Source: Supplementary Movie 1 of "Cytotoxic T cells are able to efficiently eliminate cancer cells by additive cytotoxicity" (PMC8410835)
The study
The authors film cytotoxic T lymphocytes (CTL) meeting antigen-bearing tumor cells, in 3D collagen culture and in live mouse tumors, and follow individual contacts and what becomes of each tumor cell.

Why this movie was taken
It is part of the basic description of the coculture models. Part 1 shows mouse B16F10/OVA melanoma cells, which express the ovalbumin peptide SIINFEKL, with pre-activated OT1 CTL, mouse T cells whose receptor recognises that peptide. In the first frame one B16F10/OVA cell is outlined and one OT1 CTL circled, both labelled. The listed part 2 shows human BLM melanoma cells with human SMCY.A2 CTL, which recognise a male antigen; whether the last frame (27:18 h) belongs to part 1 or part 2 is unsure. Target cells were grown as a sub-confluent layer and overlaid with collagen containing the CTL. Imaging is bright-field, with no fluorescent marker; the methods give 30 s between recorded frames. Clock in hours:min, starting at 00:00. Field 340 x 280 µm (part 1), 280 x 270 µm (part 2); no scale bar in the frames shown.

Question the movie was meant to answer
How do CTL move and make contact with the melanoma cells, and what happens to the melanoma cells over about a day?

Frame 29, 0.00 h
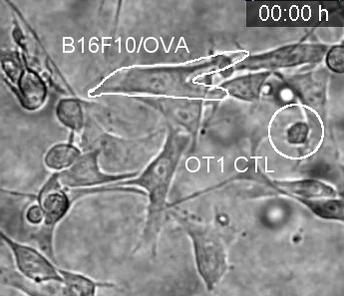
This coculture sets killer T cells against a layer of melanoma cells under a collagen gel. B16F10/OVA cells display SIINFEKL on the MHC class I molecule H-2Kb, and the OT1 receptor recognises that complex. In other work, activated CTL crawl by actin-driven amoeboid movement, then stop or slow on a target when the receptor is engaged. They form a synapse and release perforin and granzymes: perforin opens the target membrane, and granzymes trigger apoptosis. A single contact need not be lethal, since targets can repair perforin damage, so following contacts over a day tests how encounters translate into death or survival.

At the start most melanoma cells look viable and well anchored: they are spread or spindle-shaped, with long processes reaching neighbours and visible nuclei, as in the outlined cell. Several cells along one side are rounded; they could be dividing, poorly attached or already injured, and a single frame cannot tell which. The circled OT1 CTL is much smaller, compact and slightly angular, without a clear leading edge and rear, and it lies in a gap between melanoma cell bodies with no obvious synapse. Blurred round bodies nearby are probably cells or debris at another depth in the gel. No killing can be inferred yet.

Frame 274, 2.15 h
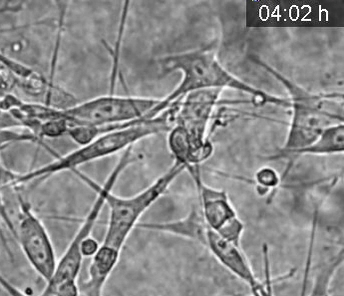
By 04:02 the CTL have docked on several melanoma cells, and the first target has probably begun to die. Several cells that were rounded at the start flatten and show nuclei within about 26 minutes, so they were poorly attached or recently divided rather than injured. The circled OT1 cell leaves its place within minutes and cannot be identified afterwards, but compact cells about 15–20 µm across keep touching spread melanoma cells. One sits on the upper end of a wedge-shaped central cell from 02:50 to 03:20. At 03:26 a body more than 30 µm wide rounds up there, and six minutes later it is a ball of blebs. Its size favours a tumor cell, and the speed fits granzyme-triggered contraction, but overlapping cells hide which cell it was, and bright-field shows neither T-cell receptor signalling nor perforin release.

The other melanoma cells narrow and extend long processes, with clear nuclei and nucleoli, so their cytoskeleton and adhesions remain active. Survival this long would fit contacts being sublethal, or many cells not yet being engaged. A dark, granular body present from the start stays on the lower process of a branched cell; it may be a corpse or a small rounded cell.

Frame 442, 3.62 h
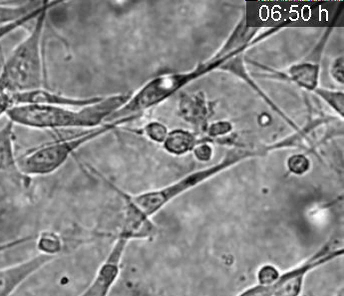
The CTL keep touring the melanoma cells, and two more targets probably die. At the central cluster the collapsed body is a ragged, granular remnant by 04:38 and does not recover, as when the membrane leaks after apoptosis. At the field edge, a melanoma process bearing a compact cell contracts, and by 04:50 a ball of small blebs lies there with a CTL-like cell at its side. The clearest sequence runs beside the central corpse: a small, spread melanoma cell with a clear nucleus is touched by a compact cell at 06:08 and by others at its ends from 06:26 to 06:44, and by 06:50 it has abruptly rounded up with three of them against it. A collapse after some 40 minutes of contacts fits one late lethal hit or accumulated damage; perforin and granzyme delivery is not visible.

Nearby, a branched melanoma cell carries a compact, dark body on its lower process throughout, yet stays spread, with a clear nucleus, and lengthens its upper process. That body was larger and granular at the start, so it may be an adhering corpse or small cell rather than a CTL, and survival beside it says little about prolonged contact. Other CTL-like cells pair, separate and change position between frames, so most contacts look brief. Most melanoma cells still look viable.

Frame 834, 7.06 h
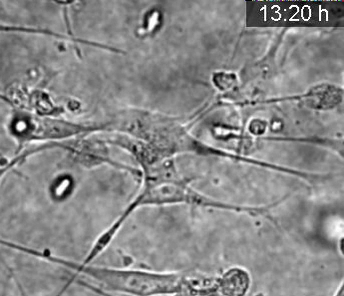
Killing now probably accumulates cell by cell while other melanoma cells stay active. The small cell that rounded up at 06:50 blebs from 06:56, with two or three CTL-like cells pressed against it for about 40 minutes, and by 07:38 is a pale, granular corpse. Blebbing followed by leakage in under an hour fits granzyme-driven apoptosis that ends in loss of membrane integrity, and the lasting attachment of several CTL makes them the likely cause, though no hit is visible. A similar course follows beside the neighbouring melanoma cells: a large, dark, rounded body touches a compact cell at 11:08, and by 12:14 a pale, granular mass occupies its place and persists. By 08:56 ragged corpses lie in several places.

Compact cells keep changing partners, and one at 10:02 trails a tail, as crawling CTL do. The central melanoma cells remain spread and keep remodelling their processes, so they may have escaped contact or repaired sublethal damage. The body on the branched cell's lower process now lies in line with it and tapers at both ends, so by this stage it is more likely a slender tumor cell's body than a docked CTL.

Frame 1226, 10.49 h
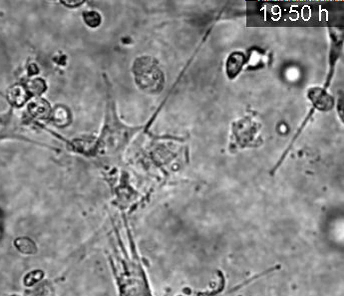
Killing has probably overtaken survival here: the central melanoma network breaks up between 15:32 and 19:50. The clearest death is above the centre. A rounded, dark body about 30 µm wide lies there by 16:02 with a compact cell pressed against it, is ragged by 16:14, and by 16:26 has become pale and swollen with an internal nucleus-like body. This fits apoptosis passing into membrane failure within about 25 minutes, and by 19:50 the corpse has shrunk. Its size points to a tumor cell, and the attached cell is probably a CTL.

At 14:26 and 15:32 compact, CTL-like cells lie on or beside the still-spread central cells. By 16:38 the slender tumor cell's lower process is a row of beads, fitting cytoskeletal collapse, though beads can also be left by a retracting cell. CTL-like cells press on a ragged corpse at 17:38 and again from 18:14 to 18:50. That corpse appears to be the one left near there in the first hours, so CTL still stop on long-dead targets.

Accumulated hits could explain deaths this late, but individual hits are not visible and some tumor cells may have migrated away. Survivors remain: one central cell extends a new upward process, and another spreads in from below. The escape or repair I suggested for the central cells was, for most, at best temporary.

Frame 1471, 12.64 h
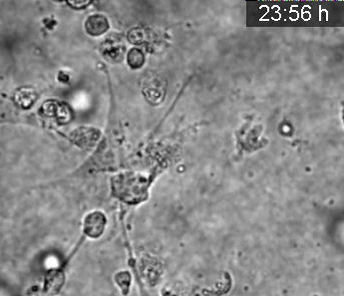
Killing now reaches two tumor cells that were still spread, and both collapse with CTL-like cells close by. The melanoma cell spreading in from below still has broad processes when compact cells reach its sides at 19:56–20:02. It draws in by 20:14, is a ragged ball by 20:44 and a pale, granular mass by 21:14. It never respreads, so mitotic rounding is unlikely and apoptosis followed by membrane failure fits. Above the centre, a long, thinly stretched cell breaks down between 21:14 and 21:20 among several compact cells; two or three stay on it as it becomes a granular remnant by 21:50. Contact precedes the first collapse and coincides with the second, but no lethal hit can be singled out. Near this remnant, the older swollen body fades over four hours, as a leaking corpse would.

CTL-like cells keep patrolling, some trailing tails. One presses on a body left of centre from 21:14 to 22:32; that body swells and stays pale and granular after the visitor is gone, perhaps from membrane damage.

Survival is still uneven: the thin central cell keeps its upward process, while a newly contracted body at 23:56 could be dying or merely retracting. The spindle cells on the right leave their places within 90 minutes, so some losses are probably migration rather than killing.

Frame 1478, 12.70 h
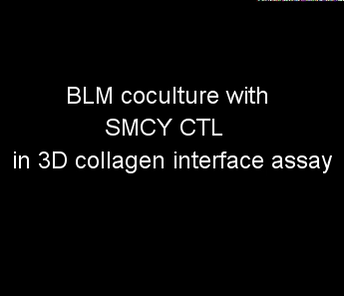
The mouse coculture record ends here and the movie switches to a human pair, so no cell behaviour is visible in this interval. The title card names BLM melanoma cells with SMCY CTL in a 3D collagen interface assay, where the CTL move between the tumor layer and the overlying gel. From other work, SMCY.A2 CTL recognise a peptide of the Y-chromosome-encoded protein SMCY (KDM5D) presented on HLA-A2. The antigen differs from SIINFEKL, but the perforin and granzyme route should be the same. A self-made antigen may be displayed at a lower level than introduced ovalbumin, which could affect CTL arrest and killing, though that is a guess.

The fate of the contracted mouse melanoma cell at 23:56 stays unresolved, as does that of the thin central cell that still kept its upward process. The human cells should be read as a fresh encounter, not as a continuation of the damage accumulated in part 1. The 27:18 h frame now probably belongs to this human part.

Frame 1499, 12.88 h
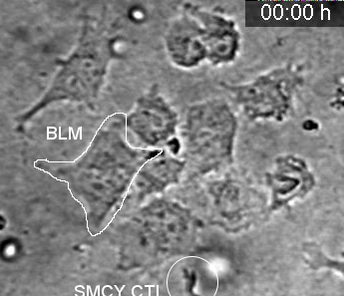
The human coculture starts from a largely intact tumor layer, which the SMCY CTL have only begun to encounter. The outlined BLM cell is broad and flat, with several pointed processes anchoring it, and it borders similarly flat neighbours. Well-spread cells like these have working adhesions and an intact cytoskeleton, so later rounding or granularity can be judged against them. They are flatter than the spindle-shaped B16F10 cells, probably offering CTL a wide surface to crawl over.

The circled SMCY CTL is small and narrow, without an obvious synapse on a BLM cell. The best candidate for a contact is a folded, refractile, elongated body lying on a partly rounded BLM cell at the right of the group, which looks like a CTL crawling over it. A small, dark body where several BLM cells meet, at the tip of the outlined cell, may be a CTL or debris. Bright-centred round bodies could be CTL in the gel or inert particles.

Two rounded, touching BLM cells might be recent daughters or poorly spread cells. With ragged material already present at one edge, not all later debris can be attributed to CTL.

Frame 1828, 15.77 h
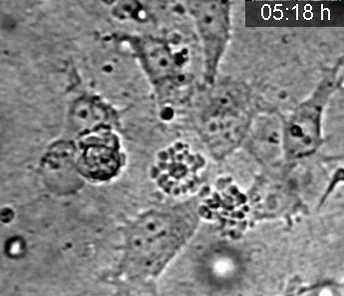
Killing of the human tumor cells now becomes visible, with at least four BLM cells collapsing between 01:48 and 05:18. The first gives the clearest order of events: a dark, CTL-like body presses on the edge of the spread upper-left cell from about 01:36, the cell is still flat at 01:48, and six minutes later it is a ball of small blebs with that body still attached. It keeps this form for about half an hour, then ruptures into fragments and a large pale blister by 02:30, so membrane failure follows apoptosis. An elongated, CTL-like body lies against the foot of the outlined cell from 02:18; that cell contracts by 02:54 and is a dark ball by 03:30 that never respreads. A bright, CTL-like body presses on a lower-right cell at 03:30, and it rounds and blebs within six to twelve minutes. The central spindle cell is intact at 04:12 and a ball of blebs at 04:18, without a clear lethal contact.

This fits granzyme-activated caspases: caspase-cleaved ROCK1 drives contraction and blebbing in apoptotic cells [PMC11139034]. Killing is selective, since several neighbouring cells are still spread at 05:18; the pale margin that then adjoins the left corpse may belong to a living neighbour.

The two rounded, touching BLM cells separate and elongate, which favours recent division over injury.

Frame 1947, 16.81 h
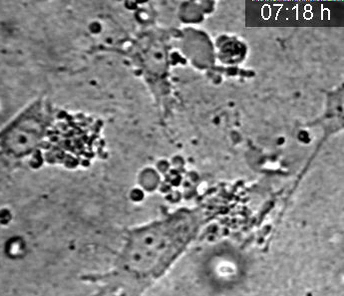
Killing spreads to two more BLM cells, and dying cells differ in how soon their membranes seem to fail. Dark, CTL-like clumps gather at the edge of the flat cell right of centre by 05:36–05:42. It contracts at 05:48, is a ball of small blebs at 05:54, and from 06:00 these give way to large pale blisters around a dark core. The left cell, by contrast, is a ball of small blebs by 05:42 and keeps them. Both start with the blebbing expected of apoptosis, so the ballooning is probably early secondary necrosis, though added perforin damage could hasten it. The upper-right spindle cell is spread, with a clear nucleus and a dark, CTL-like body at its lower tip, until 06:36, and is a ball of blebs at 06:42. The flat cell's core and pale balloon are then drawn toward it, about 40 µm in the six minutes before 07:00, so corpses can be hauled by cells or CTL bound to them. The central corpse's blebs enlarge and pale, probably as its membrane starts leaking.

An elongated CTL-like body appears beside the left ball at 06:18, and a compact one touches it from 06:42, too late to explain that death.

Survivors remain: the lower cell keeps clear nucleoli, the right cell moves away trailing a process, and a viable cell crawls around the left corpse.

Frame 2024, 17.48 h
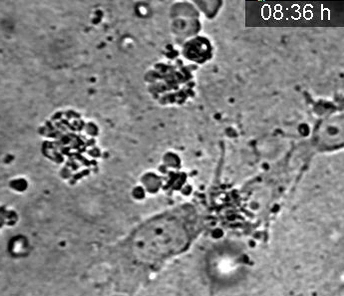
Killing now reaches the upper BLM cell, which dies by the small-bleb, apoptosis-like course. It is spread with a clear nucleolus at 07:18, though compact bodies already touch its side. An angular, CTL-like body sits at its lower tip at 07:48. By 08:12 the cell has narrowed and trails thin retraction fibres, and only six minutes later it is a ball of blebs, which tightens by 08:36. A slow lead-in followed by abrupt collapse fits caspase-driven contraction, but several contacts precede it, so the lethal one cannot be named.

The neighbouring dark corpse and its pale blister, the remains of the flat cell that ballooned earlier, change position as this cell collapses, perhaps pulled along. The left corpse keeps its blebs, while the central one loses several.

The lower cell keeps its nucleoli despite compact bodies touching it at 07:30. The right cell bears elongated, CTL-like bodies from 08:00 and narrows by 08:24, yet its nucleus stays clear. The left corpse's spread neighbour leaves view by 07:30, probably by migration.

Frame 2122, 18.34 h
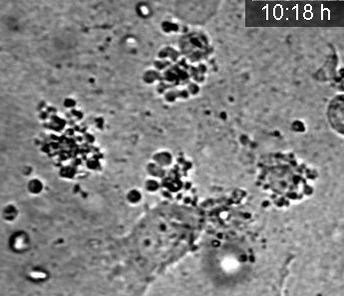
Killing now reaches a slender BLM cell that had been hidden beside the granular lower-right corpse. By 09:42 it is a narrow spindle with a clear nucleus, still elongated at 10:06, and at 10:12 a ball of small blebs sits in its place. Collapse within six minutes fits caspase-driven contraction. Dark compact bodies lie along its side beforehand, but the lethal contact is not identifiable. Part of what I took for the right cell's trailing process was probably this cell.

The right cell is injured or dividing. An elongated, CTL-like body lies along it from 08:48 to 09:06, and by 09:12 the cell has rounded up. It puts out blebs at 09:18 and 09:30, then is smooth again until 10:18. Transient blebbing with recovery could mark a sublethal hit, but mitotic cells also round and bleb for about an hour.

The older corpses keep degrading: the dark upper body pales by 08:54, fitting membrane failure, and the upper ball's blebs coarsen by 10:18. An elongated, CTL-like body protrudes from the left corpse at 09:42, too late to explain its death. The lower cell keeps its nucleoli, though elongated bodies lie along its upper margin at 09:12 and 09:24.

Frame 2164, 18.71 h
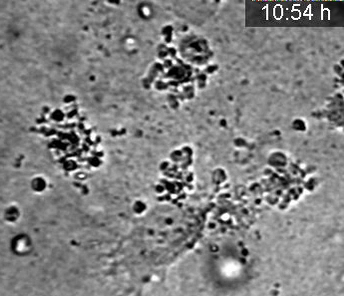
Killing probably reaches the right BLM cell now. It is still smooth and rounded at 10:18, a large bleb swells from it at 10:24, it turns granular by 10:30, and by 10:54 it has ragged projections. That favours injury over completed mitosis, although a cell killed during division is possible, the cell is partly out of view and its lethal contact is not identifiable.

The slender cell that collapsed last interval keeps degrading: its fine blebs coarsen and a large pale one swells from 10:42, as when apoptosis passes into membrane failure. The central corpse's pale blebs also change shape every few minutes, either from fluid shifts in a leaking corpse or from CTL tugging at it.

The lower cell, the main survivor, narrows and develops long dark strands at 10:36–10:42, then streaky, frayed margins. It may be retracting or being crossed by CTL; dark nucleolus-like spots persist, so death cannot be called.

Small, dark bodies about 7 µm across lie just outside the left corpse from 10:42. They are more likely fragments shed by the dying cell than a CTL moving on, because they are smaller than the crawling CTL in this coculture and stay beside the corpse.

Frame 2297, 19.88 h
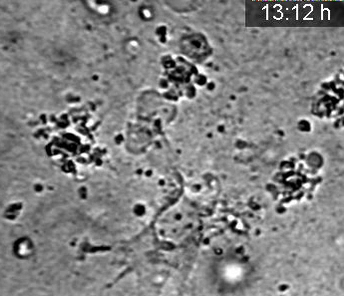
The central corpse passes into membrane failure and is carried away, while the lower BLM cell, the last well-spread one in view, stays active. The corpse keeps its blebs until 12:48. At 12:54 a thin-walled, pale sphere swells from it, and over the next 18 minutes sphere and granular contents move stepwise about 45–50 µm toward the upper corpse, joined to the lower cell by a curved strand at 13:12. This fits secondary necrosis, with water entering through a leaky membrane, in a corpse stuck to a living cell's extending process. A passing CTL tugging at it is less likely but possible.

The lower cell spreads smooth margins and pointed processes at 11:18–11:42, with nucleolus-like spots still clear, so the fraying I noted earlier was reversible. It looks drawn in and ragged at 12:06, yet shows a rounded nuclear area with a dark spot again by 12:24–12:30. A dark, tailed, CTL-like body lies at its margin at 13:12. It therefore survives repeated retraction with CTL nearby.

The right cell becomes a dark cluster of blebs, supporting its death, while the upper corpse compacts. Bright bodies, probably CTL in the gel above, appear and leave between frames, so searching apparently continues despite few remaining targets.

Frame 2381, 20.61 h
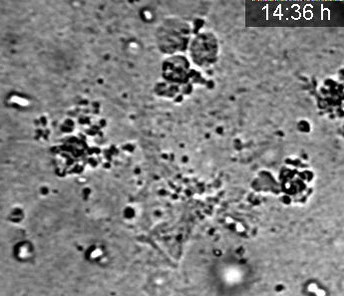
The lower BLM cell is probably still alive and rearranging the remains of its neighbours as it moves. A broad process reaches from it toward the upper corpses at 13:18, comes and goes until 14:12, then largely disappears by 14:18; meanwhile the cell rounds out a smooth lower margin and by 14:36 draws it into a sharp triangle. Such reversible shape change argues for working actin and adhesions. The swollen central corpse, carried along with this process, reaches the upper corpse by 13:24, then becomes streaky and granular but stays put.

A tailed, CTL-like body at the lower cell's margin reverses its thick end between 13:36 and 13:54 and is gone by 14:06, fitting a brief non-lethal contact, though it could be a retracting process.

The left corpse's blebs string out toward the centre. On the lower-right corpse, a smooth lobe changes shape and side, so it may be a visiting CTL rather than the swelling bleb I described.

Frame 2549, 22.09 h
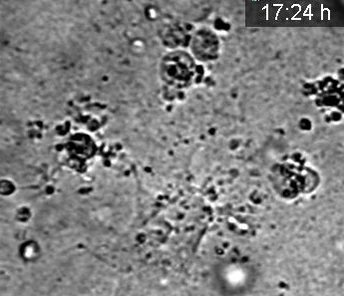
The lower BLM cell apparently survives further CTL visits, while its dead neighbours pass into late membrane failure. Elongated, CTL-like bodies lie on its lower margin at 15:06 and its left margin at 15:18, and one crawls along its upper and left side from 15:36 to 16:18. None is followed by collapse, so these contacts either delivered no hit, delivered repairable ones, or passed above the cell. The cell keeps remodelling: it sends a broad process upward at 15:00, and a thin strand stays there through 16:54. A thick, curved band crosses its lower side at 16:42–16:54 and is mostly gone by 17:24; it may be the cell's own edge or another elongated CTL. Its nucleus is hard to make out among the debris. A dark, round particle beside it shifts from 15:30, probably dragged by the moving cell; engulfment cannot be shown.

The corpses swell rather than recover: the left one and the lower upper-group one become smooth-edged spheres from about 16:00, and the lower-right one grows a thin-walled blister from 16:24. That fits apoptotic remains becoming leaky and taking up water. The adjacent streaky body shrinks by 17:24, perhaps by losing contents. A round body trailing a thin strand enters at the left edge by 17:24.

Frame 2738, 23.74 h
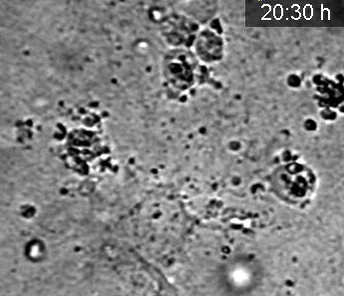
The lower BLM cell, or one that has crawled into its place, is still alive and moving more than ten hours after the first collapses, despite further CTL visits. A dark, elongated body lies on its left side at 17:36, turns tailed and moves up along that side until 17:54, and another with a thick head and long tail stretches across its lower left at 18:36–18:48. Both look like crawling CTL, though a thin retracting process is not excluded, and neither is followed by blebbing. The cell drops a smooth-edged lobe downward at 18:54 and shows oblique strands by 19:30. At 19:30–20:00 a pale rounded area with a dark spot, probably nucleus and nucleolus, lies at its centre, supporting survival. By 20:30 a thick curved margin lies farther down; this may be the same cell moving off, a second one, or an elongated CTL, so survivor identity is no longer secure.

The tailed body at the left edge stretches, turns and rounds up beside a dark particle at 18:54, then is gone by 20:00 without visibly reaching the survivor. Another passes the upper corpses at 20:00.

The corpses keep decaying. The lower-right one's blister becomes a thin-walled sphere around clumped contents, fitting water entry through a leaky membrane, while the left one loses its round outline by 20:30.

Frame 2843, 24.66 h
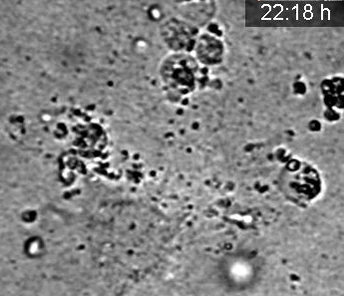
The surviving BLM cell probably stays alive by spreading and remodelling, and no new collapse is visible. A tailed, CTL-like body lies at its lower left edge at 20:42 and an elongated one there at 20:54, then both are gone; the thick curved margin of 20:30, which has vanished by 20:48, may have been the same visitor. A long thin edge crosses the debris at 21:06, and from 21:24 a flat, finely granular area remains below. No bleb ball forms, which favours a thinly spread cell over a dying one, although by 22:18 its outline and nucleus are too faint to confirm this. One more CTL contact has apparently passed without killing.

Beside the left corpse, a pale granular cluster seen at 21:06 becomes a compact dark clump by 21:24 and then stays put. It may be debris gathered by the moving survivor, or a dying CTL.

Part of the left corpse is round again from 21:06, and a lobed body adjoins it by 22:18, either swelling or a visitor. In the lower-right blister, the clumped contents settle against one side, as in a fluid-filled corpse. A CTL-like body enters near the upper corpses at 22:00 and is gone 18 minutes later, so some CTL apparently still patrol.

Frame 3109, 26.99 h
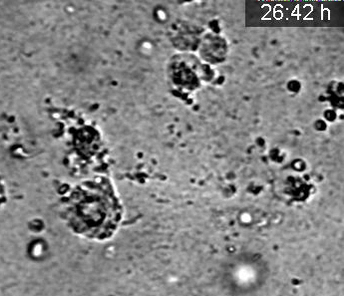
After a run of CTL visits, the thinly spread BLM cell abruptly contracts, so lethal injury becomes likely. Its flat, finely granular area persists from 22:18 to 26:18, supporting the earlier reading of a spread cell. From 24:06 CTL-like bodies come and go on it: a dark, tailed one at its left margin until 24:24, a bright, elongated one beside the left corpse at 24:30, a long, tailed one along the left margin at 25:12–25:18, and compact ones with strands and folds at its upper margin from 25:42 to 26:12. Between 26:18 and 26:24 the whole cell draws in, and by 26:42 it is a thick, coarsely granular body about 50 µm across, with a retraction fibre on one side. Actomyosin contraction after one late hit or several accumulated ones fits this sequence, but no hit or bleb ball is visible and some strands may be the cell's own. This cell line retracted reversibly before, so death cannot yet be called; at this size, full mitotic rounding is unlikely.

The lower-right corpse loses its thin-walled blister by about 23:24, leaving a dark clump, as if the leaky membrane burst. A bright body near it, probably a CTL, changes shape from 23:36 and crawls off after 24:30, leaving a small bright dot. A tailed body enters on the left by 26:42, so some CTL probably still patrol.

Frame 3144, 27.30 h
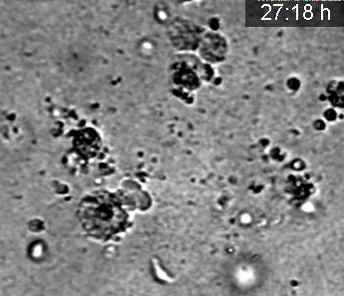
The last BLM cell is probably being injured: it now blebs violently instead of respreading. Its retraction fibre is gone by 26:54, the body tightens to roughly 40 µm, and its dark centre becomes a compact clump, perhaps a condensing nucleus. From 26:48 large, smooth lobes swell from its upper side and change shape and position every few minutes through 27:18. Such lobes form where contractile pressure pushes membrane off the actin cortex, so the cell probably still has working actomyosin. A CTL hit followed by caspase-driven contraction would fit, but no hit is visible, one lobe could be an attached CTL, and live cells can bleb too. Its death is likely but unproven as the record ends.

CTL still patrol: the tailed body on the left is gone by 26:48, and at 27:18 a bright, crescent-shaped one appears below the blebbing cell while another lies beside the lower-right corpse. The older corpses barely change. After 27 hours, no well-spread BLM cell is recognisable in view.

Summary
CTL crawl through the collagen interface, touch antigen-bearing melanoma cells and move on. In other work, they kill through perforin pores and granzyme-triggered apoptosis; here only shape and movement are visible. In the mouse coculture, most spread B16F10/OVA cells stay active for hours while compact CTL-like cells change partners. A first body blebs at 03:26–03:32. The clearest killing follows: a small spread cell is touched from 06:08, rounds up by 06:50 with three CTL-like cells on it and is a granular corpse by 07:38. Further collapses come at 11:08–12:14, 16:02–16:26 and, with CTL-like cells close by, 20:02–21:20. At 23:56 granular remains and a contracted cell are left, although some tumor cells probably migrated away.

In the human coculture, BLM cells collapse from 01:54 to about 10:30, mostly from a spread shape to a ball of blebs within six minutes. Corpses then swell, rupture or are dragged along. A thinly spread BLM cell, not certainly the same one throughout, survives repeated CTL-like visits, contracts abruptly at 26:18–26:24 and blebs violently until 27:18, its death likely but unproven.

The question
The movie answers this largely for movement and fate, less for cause. CTL-like cells move as compact or tailed bodies, making mostly brief, repeated contacts, but several stay on a collapsing target for tens of minutes (mouse, 06:50–07:32). In the clearest cases contact precedes collapse (mouse 06:08–06:50 and 19:56–20:14; human upper-left cell, 01:36–01:54). Over about a day most tumor cells still in view are lost. Some survived apparent contacts for hours (the lower BLM cell, 07:30 to at least 14:36, and it or its replacement until 26:18). Absent labels hide synapses, hit number and lethal contacts, so neither serial sublethal hits nor CTL causation of each death is shown. There is no CTL-free control.

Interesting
First, BLM cells start to die alike but leak at different times. The upper-left cell blebs at 01:54 and ruptures by 02:30; the flat cell blebs at 05:54 and balloons from 06:00; others keep small blebs for hours. This fits apoptosis passing into secondary necrosis at variable speed [secondary necrosis: PMC12697764], though extra perforin damage or a necrotic mode, as described for NK cells [PMC8323222], could hasten it. The order is fairly sure, the mechanism a guess; test with caspase and membrane-integrity reporters and perforin-deficient mouse CTL.

Second, one BLM cell or its replacement outlives its neighbours by about 16 hours despite CTL-like visits (15:06–16:18, 17:36–18:48, 20:42–20:54), then contracts after another run of them from 24:06. Repair of perforin lesions and additive hits, known from other work [PMC9288431], would fit; so would low antigen or contacts that never engaged. Survival is fairly sure, identity and mechanism less so; test with nuclear tracking, calcium or DNA-damage reporters, and altered antigen dose.

Third, CTL-like cells visit corpses: several press on an old mouse corpse between 17:38 and 18:50. Residual antigen could divert them from live targets, or they may meet corpses by chance. Confidence is low to moderate; test with labelled CTL, comparing dwell times on antigen-positive and antigen-negative corpses.

